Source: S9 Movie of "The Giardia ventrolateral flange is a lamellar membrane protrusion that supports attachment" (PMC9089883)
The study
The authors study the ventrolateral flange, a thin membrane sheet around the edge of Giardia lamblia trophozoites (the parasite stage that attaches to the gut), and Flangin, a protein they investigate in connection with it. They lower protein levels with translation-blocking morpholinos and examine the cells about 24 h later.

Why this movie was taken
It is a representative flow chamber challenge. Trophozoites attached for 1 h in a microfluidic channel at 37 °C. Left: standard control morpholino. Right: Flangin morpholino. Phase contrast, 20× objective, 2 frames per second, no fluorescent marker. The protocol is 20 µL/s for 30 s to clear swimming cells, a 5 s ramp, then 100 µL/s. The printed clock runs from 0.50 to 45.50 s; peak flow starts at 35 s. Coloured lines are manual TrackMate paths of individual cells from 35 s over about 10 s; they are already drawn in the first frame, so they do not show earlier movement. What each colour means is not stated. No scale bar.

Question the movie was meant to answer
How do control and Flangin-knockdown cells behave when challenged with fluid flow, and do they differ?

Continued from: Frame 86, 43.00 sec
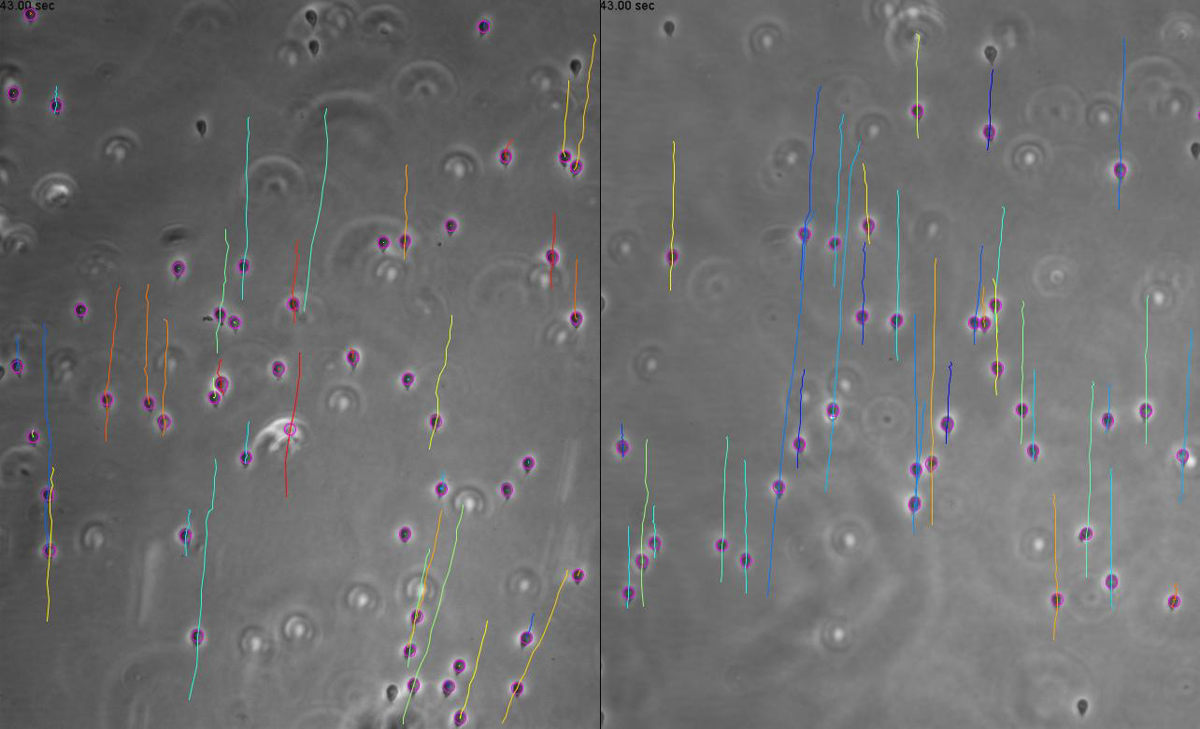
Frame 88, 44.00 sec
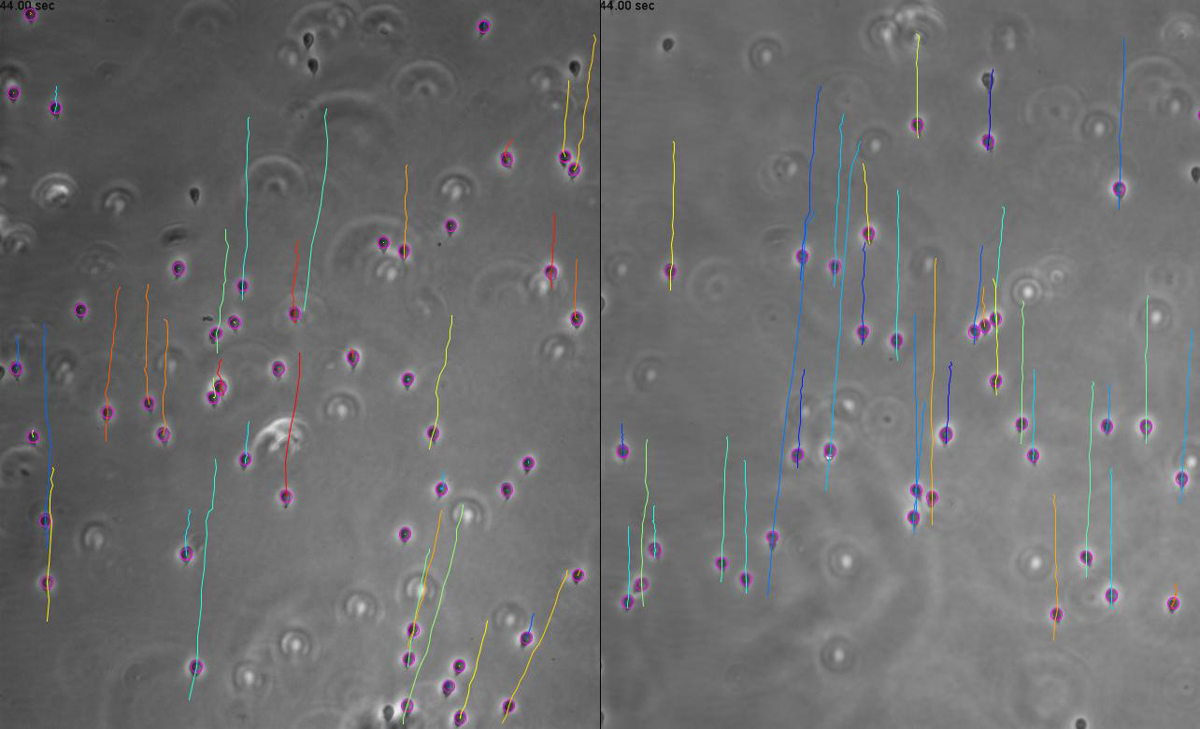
Once a cell's grip has largely failed, its slide can persist without detachment. The fastest control does not brake again as its earlier slowing hinted, but travels nearly four more body lengths at an almost even pace. An untracked control upstream does much the same. Both stay sharply focused with tails downstream, as expected if drag is balanced by friction at the wall. They outpace every tracked knockdown cell, although about three-fifths of the tracked controls remain fixed, including several that slid and stopped.

Nearly all Flangin-knockdown cells still slide, mostly by half to slightly over one body length. In a touching trio, the middle cell hardly shifts while both companions slip, so local flow alone is unlikely to explain the difference. One out-of-focus body, newly arrived in the knockdown channel, advances about seven body lengths past stationary blurred ones; it is probably a loose cell or one slipping on the opposite wall. No tracked cell visibly detaches, so knockdown still appears to make slipping commoner rather than uniquely fast.

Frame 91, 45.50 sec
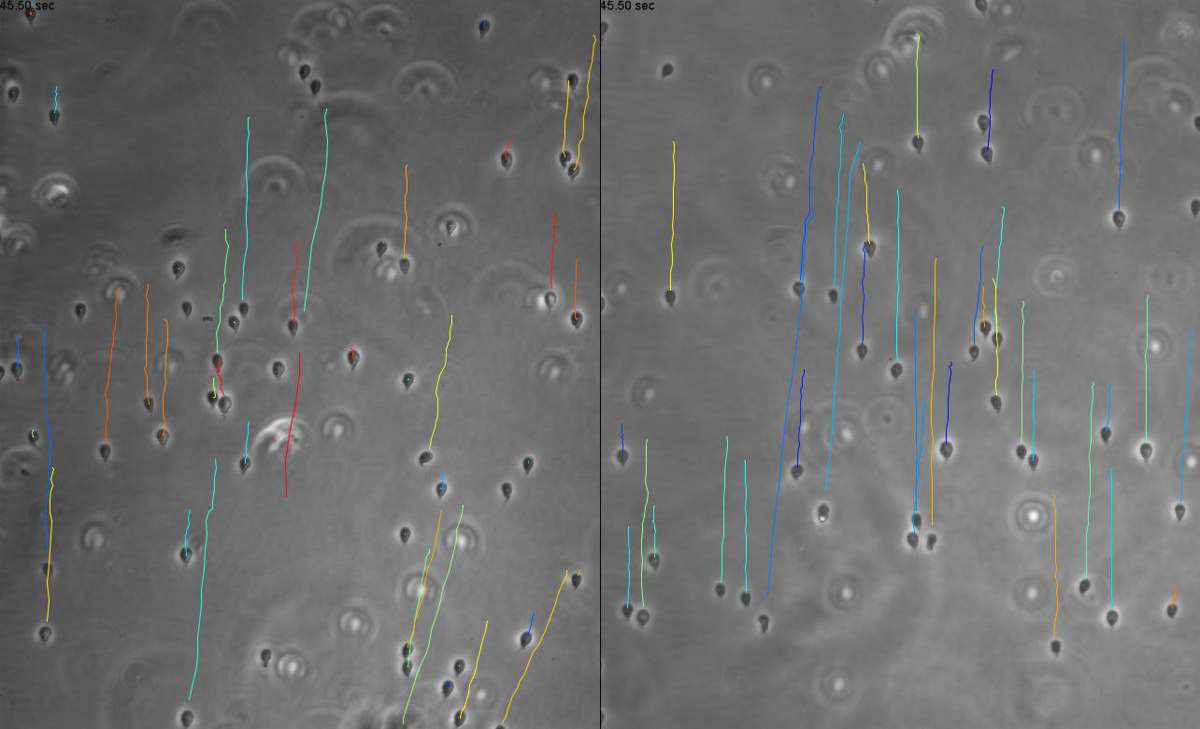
Drag still slides cells along the wall without visibly stripping off a tracked one. Most Flangin-knockdown cells move about one body length in 1.5 s, and the fastest nearly five; a few barely shift, including the middle cell of the trio. About three-fifths of tracked controls stay fixed, yet the fastest control now outruns every sharply focused knockdown cell. It travels eight to nine body lengths, faster than before but nearly evenly, and carries on past its path's end. From one to three body lengths per second early in peak flow it has quickened to about six, with only brief slowing, so its brake has worn away progressively rather than in one step.

The loose-looking knockdown body continues about twelve body lengths at a fairly even pace, overlapping two wall cells without visibly disturbing them. It is probably slipping on the opposite wall.

After about 10 s of peak flow, every tracked knockdown cell has slid at least a body length and almost all are still sliding, whereas about a third of controls never slid appreciably and many others have stopped again. The contrast is a more widespread and more persistent loss of sliding resistance after Flangin knockdown, with adhesion largely retained. Poorer flange contact or sealing could explain this, but flange structure is not visible, and one pair of fields cannot exclude differences in shear or initial attachment.

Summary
*Giardia* trophozoites hold to a surface with a ventral disc, thought to work by suction, while flagella swim and reposition them. The flange around the edge may add contact or help seal. During gentle flow (0.50–30 s), both populations mostly stayed attached as loose material washed past. Flangin-knockdown cells turned and crept more, sometimes upstream: in the first 6 s over half shifted by at least a quarter of a body length, against about a tenth of controls. This suggests flagellar propulsion against a looser hold, though one control skated similarly. The difference shrank with time. One weakly held control was lost by 31.00 s, early in the ramp. As drag rose, crosswise knockdown cells swung tail-downstream by 34.50–35.50 s.

Peak flow (35–45.50 s) then produced sliding rather than visible detachment of tracked cells. All 35 tracked knockdown cells slid more than a body length. About a third of tracked controls (17 of 48) ended within half a body length of where they began. Of the 31 that slid, 14 stopped again for at least 2 s; no knockdown cell did. Drag apparently overcame resistance to sliding before it overcame adhesion.

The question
The two populations differ in how many cells slip and in whether slipping stops. Compare 35.50, 41.00 and 45.50 s: many controls keep or regain their places, whereas nearly all knockdown cells keep moving downstream, at a typical 0.7 body lengths per second over the 10 s against 0.2 for controls. While they are moving, most sliders in both populations go at similar speeds, and one control ended faster than any tracked knockdown cell. Tracked cells in both populations stay on the wall, so detachment does not distinguish them here.

The movie answers partly. It shows the behavioural difference clearly, but one field per condition cannot exclude differences in local shear, cell density or initial attachment; some control paths also slant. Neither the flange nor remaining Flangin is visible, so a sealing or contact defect remains an inference. Faster sliding is not specific to the flange: cells depleted of the disc protein DAAP1 also slide faster in a similar assay (PMC8986099).

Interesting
1. Knockdown cells moved before strong flow; one advanced upstream by 27.00 s. Flagella may skate cells whose discs engage only loosely; in other work, cells skim with flange and disc rim touching before they seal (PMC3150270). I am confident in the movement, less in its cause. Blinded tracking without flow, high-speed flagellar imaging and a Flangin rescue would test it.

2. Sliding controls often stop again under unchanged flow (37.00–42.00 s), beside others that keep sliding, while knockdown cells pause only rarely. An intact flange may help a slipping disc reseal. One control did the opposite, quickening with brief slowing from 36.00 s to the end. The arrests are clear; their cause is not, and patches of wall or cell cycle could contribute. Imaging disc and flange contact by interference reflection or TIRF during flow, on uniformly coated glass, could separate these.

3. Cells slid many body lengths yet stayed at the wall. Resistance to sliding and adhesion normal to the wall may be partly separable, with Flangin affecting mainly the first. I am fairly sure of the sliding, tentative about Flangin's role. Shear ramps to detachment combined with normal pulling by micropipette would test this.

